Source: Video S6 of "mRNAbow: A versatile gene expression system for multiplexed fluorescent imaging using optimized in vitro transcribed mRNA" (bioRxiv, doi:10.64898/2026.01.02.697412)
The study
The authors make synthetic mRNAs with different caps and modified bases, deliver them to cultured cells, tissue slices and embryos, and test how they perform for expressing fluorescent markers and biosensors.

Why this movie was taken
It is part of testing a functional biosensor delivered as mRNA. Human iPSC-derived cardiomyocytes were transfected, using a lipid reagent, with mRNA encoding the calcium indicator GCaMP8s (5-methylcytidine-modified, CleanCap M6 cap). Green is GCaMP8s, which gets brighter when calcium rises. No stimulus is described. Single panel, live imaging on a Zeiss LSM 980 with a 63x water objective. There are 200 frames; the printed clock runs from 0.0 to 15.9 s, about 0.08 s per frame. The caption instead gives 0.93 s per frame, which does not fit the clock, so the true interval is unsure. Scale bar 10 µm. No structures are labelled in the frames.

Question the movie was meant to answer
Does GCaMP8s fluorescence change over time in these cells and, if so, where, when and by how much?

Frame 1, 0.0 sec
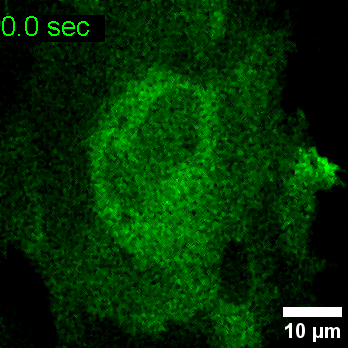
A human iPSC-derived cardiomyocyte has translated the delivered mRNA into GCaMP8s, a calmodulin-based indicator that brightens when it binds calcium. In cardiomyocytes generally, an action potential opens L-type calcium channels, the entering calcium triggers ryanodine receptors to release more from the sarcoplasmic reticulum, and the rise drives contraction. SERCA and the sodium-calcium exchanger then clear it. Immature iPSC-derived cells often fire spontaneously, so transients could appear without a stimulus; they may also show local releases or waves, since their T-tubules are poorly developed. The recording tests whether the mRNA-made sensor can report such events.

The cell now looks to be at low or moderate calcium, probably between beats, with dim, grainy signal throughout its thin, spread cytoplasm. A dimmer oval about 10 µm across, bordered by stronger signal, is probably the nucleus, with less indicator than the thicker cytoplasm around it. A pointed protrusion at the free edge is the brightest place. It could hold locally raised calcium, or simply more indicator or a thicker fold of cell. One frame cannot separate these, because GCaMP8s brightness depends on both calcium and the amount of sensor; only change over time will. No sarcomere striations are resolved.

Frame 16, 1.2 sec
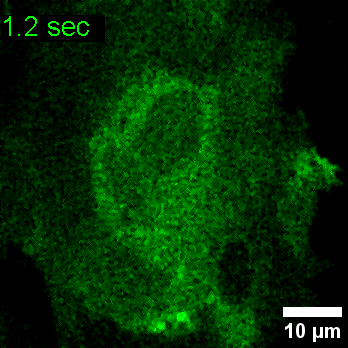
The cardiomyocyte has probably begun releasing calcium locally. At 0.9 s GCaMP8s brightens modestly in a strip of cytoplasm beside the unlabelled gap, roughly 10 µm inward from the cell's lower margin, and fades by the next frame, so a first small release probably opened there and failed to spread. By 1.2 s, within a single frame (about 0.08 s on the clock), two neighbouring spots a few micrometres across light up on the lower margin, with a fainter focus about 8 µm inward, toward the nucleus. The margin has not visibly moved, so a shift or fold of the membrane is a less likely cause.

The rest of the cytoplasm and the nuclear region stay near their earlier level, which argues against an action potential so far, since that would normally raise calcium across most of the cell almost at once. More likely, clusters of ryanodine receptors, or perhaps IP3 receptors, are opening near the surface and emptying a patch of sarcoplasmic reticulum. Whether this dies out or recruits neighbouring clusters into a wave is not yet clear.

The pointed protrusion has stayed bright throughout, without a distinct transient, which favours more indicator or thickness there over a calcium event.

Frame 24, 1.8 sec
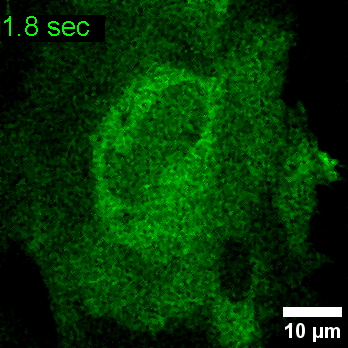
The local release has grown into a cell-scale calcium transient: by 1.3 s GCaMP8s brightens from the lower margin up to the cytoplasm below the nucleus, and by 1.4 s strongly in the lobe beyond it, about 45 µm from the first foci. The lower region fades first, and by 1.8 s most of the signal has fallen, probably through SERCA and sodium-calcium exchange. This order fits a wave of calcium-induced release. On the printed clock it travels at over 200 µm/s, faster than usual cardiac waves, so an action potential triggering uneven release is also possible, and my earlier argument against one is weaker.

The cell probably twitches: the nuclear border and a nearby unlabelled gap shift about 1.5 µm together by 1.5 s, then begin to return, as expected when calcium binds troponin. The movie's brightness scale appears to drop by over a third during the transient, so the early darkening of the nucleus and dimming of the protrusion are not falls in calcium. Allowing for it, the nucleus rises more slowly than the cytoplasm and peaks near 1.6 s, perhaps because calcium enters it late, while the protrusion stays level and does not join the rise.

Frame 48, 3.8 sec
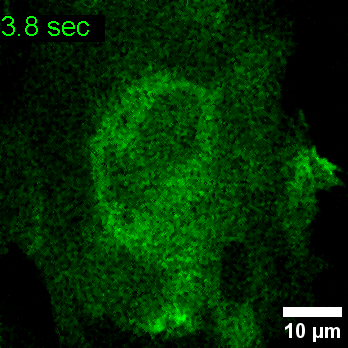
The cardiomyocyte finishes clearing the first transient, rests, and then releases calcium again from the same place. GCaMP8s fades further across the cytoplasm until about 2.5 s, then stays low and nearly steady through 3.4 s. SERCA is probably refilling the sarcoplasmic reticulum while ryanodine receptors recover, although slow calcium unbinding from GCaMP8s could stretch the fading tail.

By 3.8 s, two foci about 4 µm apart brighten at the lower margin, with a band reaching roughly 10 µm inward toward the nucleus. The lobe beyond the nucleus and most other cytoplasm remain dim, so this looks like the start of an event, about 2.6 s after the previous one on the printed clock.

Return to the same site suggests a release-prone patch, perhaps with sensitive ryanodine receptors or a well-loaded store, and strengthens the case for a wave starting there. A spontaneous action potential that triggers release earliest at this patch remains possible. The protrusion stays bright throughout, again favouring local indicator or thickness.

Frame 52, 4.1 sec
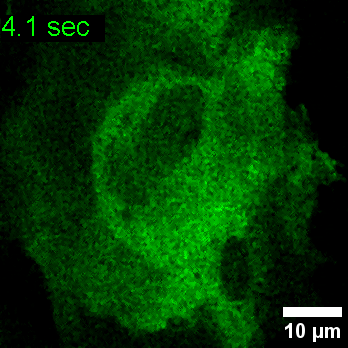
The cardiomyocyte fires its second cell-wide calcium transient, after the opening local release has died down. The two margin foci fade by 3.9 s, with no front yet seen leaving them. GCaMP8s then brightens broadly through the lower cytoplasm at 4.0 s and reaches the lobe beyond the nucleus by 4.1 s, the same order as before.

This pause weakens my reading of the foci as the edge of a growing wave. Local release may instead act as a trigger: calcium exported by the sodium-calcium exchanger would depolarize the membrane and help start an action potential, as in pacemaker cells; local releases are also reported to couple to the membrane clock in iPSC-derived cardiomyocytes (PMC13466060). The two may also merely coincide. A line-by-line scan could make a near-simultaneous rise look directional, but at 4.0 s the cytoplasm to either side of the patch, at the same level, trails the strip running through it, so part of the delay is probably real. If the caption's frame interval is right, the spread would be slow enough for an ordinary wave.

The nucleus again lags behind the cytoplasm. The protrusion's dimming matches the drop in brightness scale, so it shows neither movement nor a fall in calcium.

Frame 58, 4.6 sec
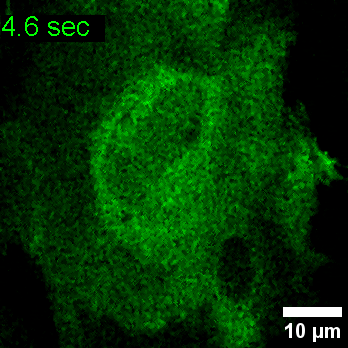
The cardiomyocyte is clearing its second transient, and the cytoplasm recovers sooner than the region around the nucleus. GCaMP8s stays high from the lower cytoplasm to the far lobe at about 4.2 s. The lower margin then fades from about 4.3 s and the lobe from about 4.4 s, while the perinuclear rim keeps more signal. Regions that rose first again fall first, probably as SERCA and sodium-calcium exchange remove calcium, although slow unbinding from the sensor also shapes the tail.

The nucleus looks dark at 4.1 s and brighter by 4.5–4.6 s. Part of that swing is the brightness scale recovering, but allowing for it the nucleus still peaks near 4.3 s, after the cytoplasm, and keeps about three-quarters of its rise at 4.6 s, when the far lobe keeps under a third. This supports delayed calcium entry, as in rat ventricular myocytes, where nuclear calcium lags because it diffuses in through nuclear pores (PMC6373492), with slow exit because the nuclear interior lacks its own SERCA. Out-of-focus cytoplasm above or below could contribute.

The nuclear border and gap reach their largest shift, about 1.5 µm, near 4.3 s and have partly returned by 4.6 s, so the twitch peaks after the calcium does.

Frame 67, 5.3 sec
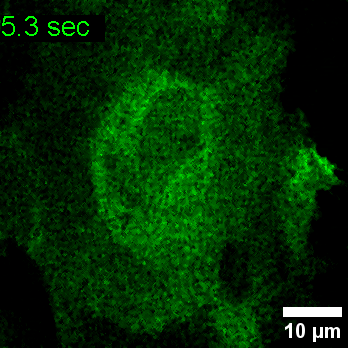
The cardiomyocyte is in the slow tail of its second transient, returning toward resting calcium. GCaMP8s fades gradually through the cytoplasm to the right of the nucleus and in the far lobe over about 0.7 s on the clock, far slower than the rise. SERCA and sodium-calcium exchange are probably removing the last of the calcium. No new foci appear at the lower margin.

The nucleus now empties as well: it dims and by about 5.0–5.3 s again stands out as a dark oval against its rim. Sensor unbinding should be similar in both compartments, so this extra delay favours calcium leaving slowly through nuclear pores, although cell movement could add to it.

The rim stays bright as its surroundings dim, much as it was at rest, so my earlier reading of slower perinuclear recovery may partly reflect thicker cytoplasm or more indicator there. The nuclear border and the gap drift back to nearly their resting places by about 5.0 s, so relaxation trails the fall in cytoplasmic calcium.

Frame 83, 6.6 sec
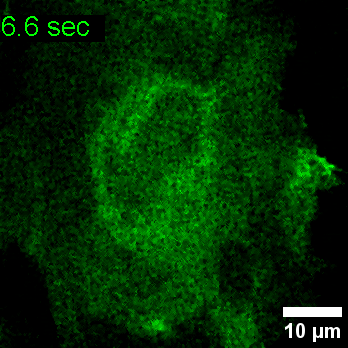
The cardiomyocyte rests at low calcium, but its release-prone patch opens without starting a beat. At 5.4 s, about 1.4 s after the second transient began, a sharp focus lights the lower margin about as brightly as the foci before the first two beats. By 5.5 s a second spot glows about 6 µm along the margin, and both have gone by 5.6–5.7 s with no cell-wide rise. GCaMP8s elsewhere stays nearly steady and the nucleus remains dark, so most clearance from the second transient is complete.

This strong release failed to spread or to excite the cell, perhaps because the store was only partly refilled, neighbouring ryanodine receptors were still recovering, or too little calcium was exchanged to depolarize the membrane. The patch does not trigger a beat every time it opens, and time since the last beat may matter more than how bright the focus is.

By 6.6 s another focus, about 4 µm across, appears at the same margin, roughly 2.8 s after the foci that preceded the second transient. That near-regular spacing hints at a third beat, but the surrounding cytoplasm has not yet joined.

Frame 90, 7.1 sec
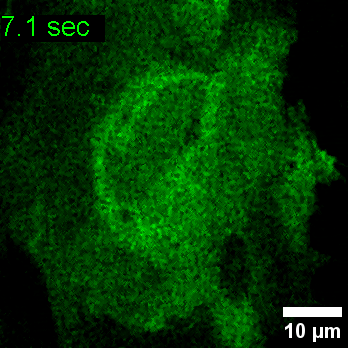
The cardiomyocyte fires its third cell-wide calcium transient, this time straight from the margin focus. Within one frame of that focus, GCaMP8s brightens from the lower margin up to the cytoplasm below the nucleus while the far lobe is still dim; the lobe follows by 6.7 s. The lower region fades from about 6.9 s, ahead of the perinuclear cytoplasm.

With no pause after the focus, my earlier trigger reading loses some support, and a spreading release regains some. A near-synchronous, action-potential-driven rise caught partway through a top-to-bottom scan could look similar, but cytoplasm beside the patch at the same level again trails the strip through it. With the early fading there, this suggests real regional differences in release or uptake.

Peaks near 1.4, 4.1 and 6.7 s give a steady spacing of about 2.6 s, consistent with spontaneous pacemaking. The nuclear border shifts about 1.5 µm by 6.8–6.9 s, probably a twitch following the calcium rise, and the nucleus again fills late, peaking near 7.0 s. The protrusion dims only as much as the brightness scale does.

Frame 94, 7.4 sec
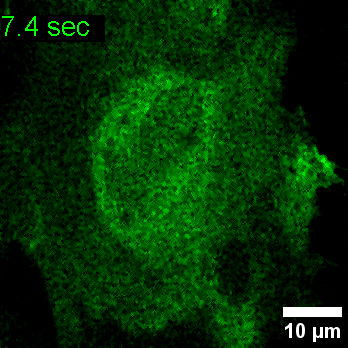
The cardiomyocyte is clearing its third transient and relaxing. GCaMP8s fades smoothly over about 0.3 s on the clock, most clearly in the far lobe and in the cytoplasm between the nucleus and the free edge. The lower cytoplasm, which had already dropped, changes less. SERCA and sodium-calcium exchange are probably still removing calcium, with sensor unbinding adding to the tail.

The nucleus loses its signal more slowly than the cytoplasm beside it: by 7.4 s it still holds nearly half of its rise, whereas the far lobe has lost about nine-tenths. As after the second beat, this fits calcium that entered late and is leaving slowly, although a thin layer of cytoplasm above or below could add to it.

The nuclear border, displaced about 1.5 µm at 7.1 s, has come roughly halfway back by 7.4 s, and the gap returns with it, so contraction is ending after most cytoplasmic calcium has gone. The protrusion brightens mainly as the brightness scale recovers. No new focus appears at the lower margin, so the release-prone patch is probably still refractory or refilling.

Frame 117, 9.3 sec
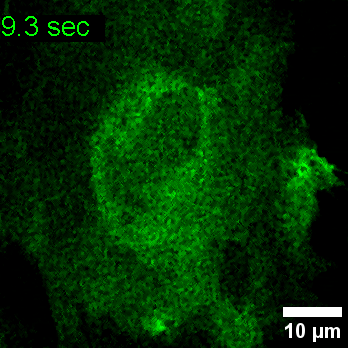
The cardiomyocyte completes its third recovery, rests at low calcium, and then its release-prone region opens several times. GCaMP8s fades slowly in the cytoplasm between the nucleus and the free edge until about 8.3 s, and the nucleus darkens against its rim over a similar period, as calcium that entered late probably leaves through the nuclear pores. SERCA is probably reloading the stores meanwhile.

Small brightenings appear on the lower margin at 8.6 s and, about 6 µm along it, at 8.8 s. At about 8.9 s the cytoplasm beside the unlabelled gap brightens, roughly 10 µm inward, and at 9.0 s the margin does again, more strongly. Each largely subsides within a frame or two, and none spreads. By 9.3 s a sharp focus about 4 µm across lights the margin, while the far lobe and the nucleus stay dim.

Several neighbouring sites thus open in the late part of the rest, and more often as the next beat comes due. That would suit stores refilling and ryanodine receptors becoming excitable again, but does not show whether the release drives the beat or merely becomes likelier at the same time.

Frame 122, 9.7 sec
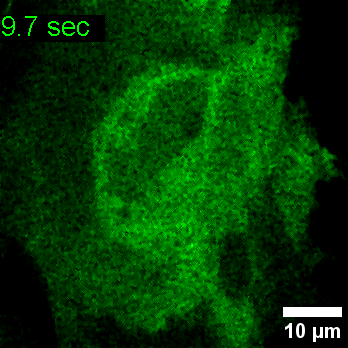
The cardiomyocyte fires its fourth cell-wide calcium transient, again straight from the margin focus. By 9.4 s GCaMP8s brightens from the lower margin to the cytoplasm below the nucleus and beside the gap, while the far lobe is still dim; the lobe follows one frame later, along with a strip of cytoplasm beyond it. The lower region is already fading by 9.5–9.7 s while the lobe stays raised. Peaks now near 1.4, 4.1, 6.7 and 9.4 s show a regular rhythm, which favours spontaneous pacemaking, with the patch activating just before each beat. A wave or an uneven response to an action potential still fits the order.

The twitch follows the calcium rise: the nuclear border has barely moved in the first bright frame, then shifts about 1.5 µm and has not returned by 9.7 s. The protrusion dims only with the brightness scale. The same drop makes the nucleus look dark while the cytoplasm peaks; allowing for it, nuclear signal climbs from about 9.4 s and is near its maximum by 9.7 s, roughly 0.2 s behind the lobe, as calcium enters late.

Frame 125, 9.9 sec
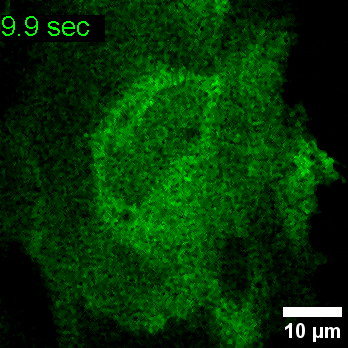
The cardiomyocyte is clearing its fourth transient from the cytoplasm while the nucleus holds the calcium that entered late. GCaMP8s fades over about 0.2 s in the far lobe, between the nucleus and the free edge, and beside the gap, as SERCA and sodium-calcium exchange probably lower calcium, with sensor unbinding shaping the rate.

The nucleus appears to brighten and, by 9.9 s, nearly matches the cytoplasm beside it. Much of that comes from the brightness scale recovering; allowing for it, nuclear signal has just passed its peak and falls only slowly, keeping about three-quarters of its rise at 9.9 s, against under a third in the lobe. A spot about 2–3 µm across near its inner edge stays dark beside the bright nucleoplasm. It is probably a nucleolus that excludes the sensor. Out-of-focus cytoplasm above or below should fill such a spot, so its contrast favours a real nuclear signal, although noise makes it hard to trace exactly.

The nuclear border is still displaced at 9.9 s but has started back, so relaxation begins while nuclear calcium is high. The protrusion's recovering brightness follows the scale and is no guide to the twitch.

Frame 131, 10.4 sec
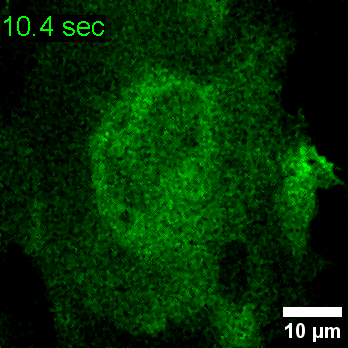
The cardiomyocyte is in the slow decay of its fourth transient, with calcium leaving the cytoplasm ahead of the nucleus. GCaMP8s fades steadily over about 0.5 s on the clock, most clearly between the nucleus and the free edge and in the far lobe. The lower cytoplasm, which fell earlier, changes less. By 10.4 s the lobe is almost back to rest, while the nucleus still keeps about a third of its rise. A shared sensor off-rate would not by itself make the two diverge, so slow calcium exit through nuclear pores remains the likeliest cause. The nuclear interior again looks brighter than the thin cytoplasm on its free-edge side, but it did so at rest too; this is the resting order returning rather than an extra sign of trapped calcium. The small dark spot inside it, probably a nucleolus, stays visible in most frames.

The nuclear border and gap drift back to near their resting places by about 10.4 s, so relaxation lasts about as long as nuclear clearance. No focus appears at the release-prone margin, which is probably still refractory or refilling.

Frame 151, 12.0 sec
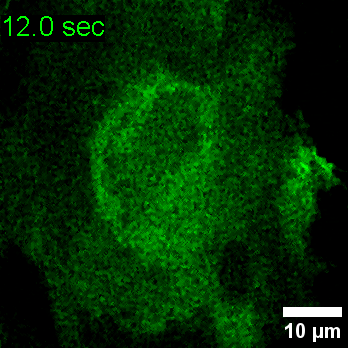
The cardiomyocyte finishes its fourth recovery, then makes two small calcium releases that do not grow into a beat. The nucleus darkens against its rim by about 11.0–11.2 s, while GCaMP8s in the cytoplasm settles to its resting level, so the late nuclear calcium has now largely left.

At 11.4 s the release-prone margin lights up over about 3 µm, as brightly as before earlier beats, and has nearly gone one frame later. At 11.8 s a second focus appears about 10 µm inward, beside the gap, near where a small release came at about 8.9 s, and it is gone by 12.0 s. The far lobe stays dim. A short-lived wave could have passed from one site to the other, but little lights up between them in the intervening 0.3 s, so two ryanodine receptor clusters probably opened separately. Either way, release stayed too small to recruit the cell or depolarize it to threshold.

The margin opened about 2.1 s after the fourth beat began, earlier than the foci that led directly into beats. As at 5.4 s, a bright focus ahead of the due time failed, which suggests the rest of the cell was not ready. A fifth beat, due near 12.0 s, has not yet begun.

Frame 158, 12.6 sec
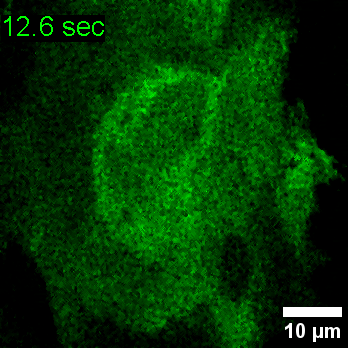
The cardiomyocyte fires its fifth cell-wide calcium transient on schedule, then starts to clear it. By 12.1 s GCaMP8s brightens from the margin patch, which carries a small bright focus in that same frame, up past the gap to the cytoplasm below the nucleus; the far lobe follows at 12.2 s and stays high through 12.3 s, while the lower margin is already fading. The peak comes about 2.7 s after the fourth, so the small releases at 11.4–11.8 s neither triggered a beat nor clearly reset the rhythm. Probably they exchanged too little calcium to shift the pacemaker or much deplete the stores.

A scan-line artefact should place the bright–dim boundary differently from beat to beat. Its repeated fall between the lower cytoplasm and the lobe therefore favours a real regional delay, though frame timing limits this.

The nuclear border shifts by about 1.3–1.5 µm through 12.2–12.4 s, again fitting a twitch that follows the calcium rise; the protrusion dims only with the brightness scale. Allowing for that scale, the nucleus peaks near 12.4 s and is still well raised at 12.6 s, when the lobe has lost more than half of its rise; the probable nucleolus stays dark inside it at 12.5 s.

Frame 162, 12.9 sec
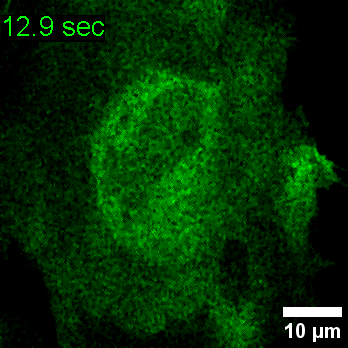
The cardiomyocyte is clearing its fifth transient and relaxing, and the cytoplasm again empties ahead of the nucleus. Over about 0.3 s on the clock, GCaMP8s fades steadily in the far lobe and between the nucleus and the free edge, while the lower cytoplasm, which fell earlier, changes less. SERCA and sodium-calcium exchange are probably still lowering calcium, with sensor unbinding adding to the tail.

The nucleus keeps nearly half of its rise at 12.9 s, when the lobe keeps only about a tenth. The same lag followed the fourth beat at a similar delay, which supports slow exit through nuclear pores as a repeatable part of each cycle. Its interior again looks brighter than the thin cytoplasm on its free-edge side, which is simply how the two compare at rest. The dark spot near its inner edge keeps its place relative to the rim, as a nucleolus would.

The nuclear border and gap move most of the way back toward their resting places, again fitting relaxation. No new focus appears at the release-prone margin, probably because its stores or ryanodine receptors are still recovering.

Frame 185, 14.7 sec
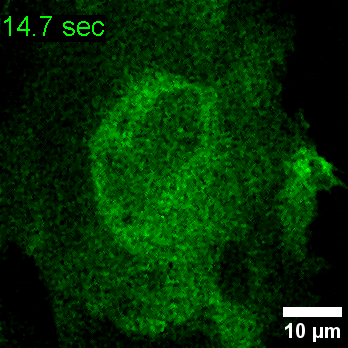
The cardiomyocyte finishes clearing its fifth transient, and its release-prone patch then opens again before the next beat. GCaMP8s declines only slightly further in the cytoplasm between the nucleus and the free edge. The nucleus loses more: it is still slightly raised at 13.2 s, is darker by about 13.5 s, and by 14.1–14.4 s again stands out as a dark oval inside its rim. This repeats the late emptying seen after earlier beats, probably as calcium leaves through the nuclear pores while SERCA reloads the stores.

At 13.6 s a focus about 3 µm across lights the lower margin and has mostly gone one frame later, with no cell-wide rise. It comes about 1.5 s after the fifth transient began, close to the delay of the failed release at 5.4 s, so the patch probably becomes excitable again well before the cell is due to beat. It is dimmer than the focus at 11.4 s.

At 14.6 s the margin brightens once more, along roughly 7 µm, and by 14.7 s it has partly faded while the far lobe and nucleus stay dim. With beats about 2.7 s apart, a sixth is due near 14.8 s, so this may be its prelude rather than another failure.

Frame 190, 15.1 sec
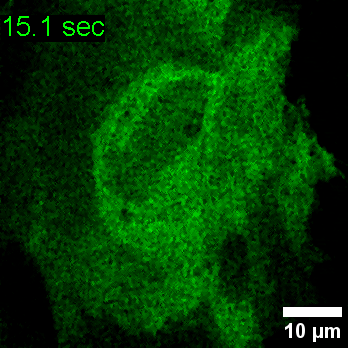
The cardiomyocyte fires its sixth cell-wide calcium transient on schedule. By 14.8 s GCaMP8s is brightest from the lower margin past the gap to the cytoplasm below the nucleus, with only a faint rise in the far lobe. The lobe follows at 14.9 s, and by 15.0–15.1 s the lower region is fading while the lobe stays raised. Peaking about 2.7 s after the fifth, this beat keeps the spontaneous rhythm and the regional order.

The margin release at 14.6 s came two frames earlier and had partly faded before the cell-wide rise, as the foci had before the second beat. Five of six beats now follow a margin release within about 0.25 s; the fifth showed one only in its opening frame. Such a pause again fits a trigger acting through the membrane, or early depolarization acting on the patch, better than one unbroken wave.

The nuclear border has barely moved at 14.8 s, then shifts about 1.5–2 µm by 15.0–15.1 s, so the twitch follows the calcium rise by a frame or two. The nucleus looks dark through 15.0 s partly because the brightness scale falls; allowing for it, its signal is near its peak by 15.1 s, again behind the cytoplasm, with the probable nucleolus dark inside.

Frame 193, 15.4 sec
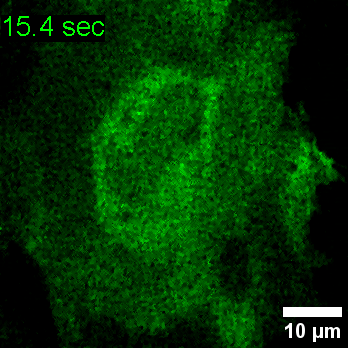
The cardiomyocyte is clearing its sixth transient and beginning to relax, with the cytoplasm again falling ahead of the nucleus. Over about 0.3 s on the clock, GCaMP8s fades steadily in the far lobe and between the nucleus and the free edge, and less steeply in the lower cytoplasm, which had started falling earlier. SERCA and sodium-calcium exchange are probably removing calcium, with sensor unbinding adding to the tail.

The nucleus brightens slightly on screen by 15.2 s and then holds, but allowing for the recovering brightness scale it has passed its peak and declines slowly, still keeping about three-quarters of its rise at 15.4 s against under a third in the lobe. This is consistent with slow exchange through nuclear pores. The probable nucleolus, distinct at 15.1 s, is hard to trace by 15.4 s, perhaps because the nucleus moves or tilts.

The gap's displacement is greatest near 15.1 s and is shrinking by 15.4 s, with the nuclear border following, so the twitch has passed its peak while nuclear calcium is still high. The protrusion regains brightness only with the scale. No new focus appears at the release-prone margin.

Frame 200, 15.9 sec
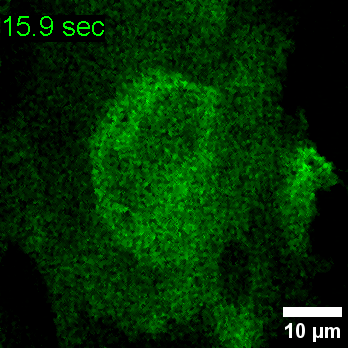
The cardiomyocyte is in the slow decay of its sixth transient, and calcium again leaves the cytoplasm before the nucleus. Over about 0.5 s on the clock, GCaMP8s fades between the nucleus and the free edge and in the far lobe, which nears its resting level while the nucleus, though it changes little on screen, still keeps part of its rise. The nucleus ends brighter than the thin cytoplasm beside it, as it is at rest. The nuclear border and gap return to near their resting places, which fits continued relaxation; the protrusion again brightens mainly with the display scale.

No focus appears at the release-prone margin before recording ends, with nuclear calcium probably still slightly raised. The recording stops about 1.1 s after this beat began, before the delay at which failed releases appeared after earlier beats. Six beats about 2.7 s apart, or roughly 22 per minute, show that the mRNA-made sensor follows repeated spontaneous transients. The caption's interval would put them about 30 s apart, unusually slow for such cells, which favours the clock. Whether the margin patch paces the beat or responds to depolarization remains unresolved without voltage recording.

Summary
A human iPSC-derived cardiomyocyte translates the delivered mRNA into GCaMP8s and shows a spontaneous calcium cycle. Probably calcium entry and sarcoplasmic reticulum release raise calcium, while SERCA and sodium-calcium exchange lower it; the movie shows calcium signal, not these proteins. Six cell-wide transients peak near 1.4, 4.1, 6.7, 9.4, 12.1 and 14.9 s on the clock, about 2.7 s apart. Each rises within 0.1–0.2 s from the lower margin toward the cytoplasm below the nucleus, then the far lobe, and decays over roughly a second. The lower region falls first. The nucleus peaks about 0.2 s after the cytoplasm and empties more slowly. After each rise the nuclear border and a nearby gap shift about 1.5 µm and return within about a second, probably a twitch. A margin patch brightens within 0.25 s before five of the six beats, but releases at 5.4, 8.6, 11.4–11.8 and 13.6 s fail to spread. The pointed protrusion stays level once changes in the movie's brightness scale are allowed for, so it neither joins the transients nor marks the twitch; its base slowly brightens by about a third, mostly between 4 and 11 s, for unknown reasons. Resting signal falls only a few per cent from the second rest to the sixth, so any bleaching looks small, although the display scale prevents a firm value.

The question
Yes: GCaMP8s fluorescence changes repeatedly, and the movie answers when and where clearly but how much only approximately. Rises at 1.3–1.4, 4.0–4.1, 6.6–6.7, 9.4–9.5, 12.1–12.2 and 14.8–14.9 s involve most of the cytoplasm. Local releases appear at the margin or beside the gap at 0.9, 1.2, 3.8, 5.4, 6.6, 8.6–9.0, 9.3, 11.4, 11.8, 13.6 and 14.6 s. As displayed, signal in the most responsive cytoplasm rises 1.8- to 2.4-fold over rest. Brightness appears rescaled frame by frame, falling by over a third at each peak, which understates the rise; allowing for it from the image noise, the increase is roughly three- to four-fold there, about 1.5-fold in the nucleus, and similar from beat to beat. These are estimates, and movement and sensor amount prevent a calcium value. Absolute timing depends on the printed clock, which disagrees with the caption; the order and regularity do not.

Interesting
1. One margin region releases calcium just before most beats, yet equally bright foci at 5.4 and 11.4 s caused none. No separate release was seen in about the first 1.3 s after a beat began, though a small one could hide in the decay. The patch may help pace the cell through sodium-calcium exchange, as local releases are thought to couple to the membrane clock in these cells (PMC13466060), or it may respond to early depolarization. The recurrence is well supported, its role is not. Simultaneous voltage and fast calcium imaging, with ryanodine receptor or exchanger block, would test this.

2. Nuclear calcium lags and outlasts cytoplasmic calcium: the nucleus falls to half of its rise about 0.8 s after onset, against about 0.5 s in the far lobe. In rat ventricular myocytes such a lag reflects diffusion through nuclear pores, limited by perinuclear SERCA (PMC6373492), and it might shape calcium-dependent transcription. I am fairly confident of the lag, less of its cause, since out-of-focus cytoplasm contributes. Separate nuclear- and cytoplasm-targeted sensors, with z-stacks and nuclear IP3 receptor block, would help.

3. The far lobe rises about one frame after the lower cytoplasm in every beat, and the lower region falls first. Cytoplasm beside the patch, at the same level, also trails it, so a scan delay alone does not explain the order. Uneven release sites or SERCA, or a fast wave, could. I am moderately confident, as the delay is near the frame limit. Faster line scans in several directions, then ryanodine receptor and SERCA staining, would test it.

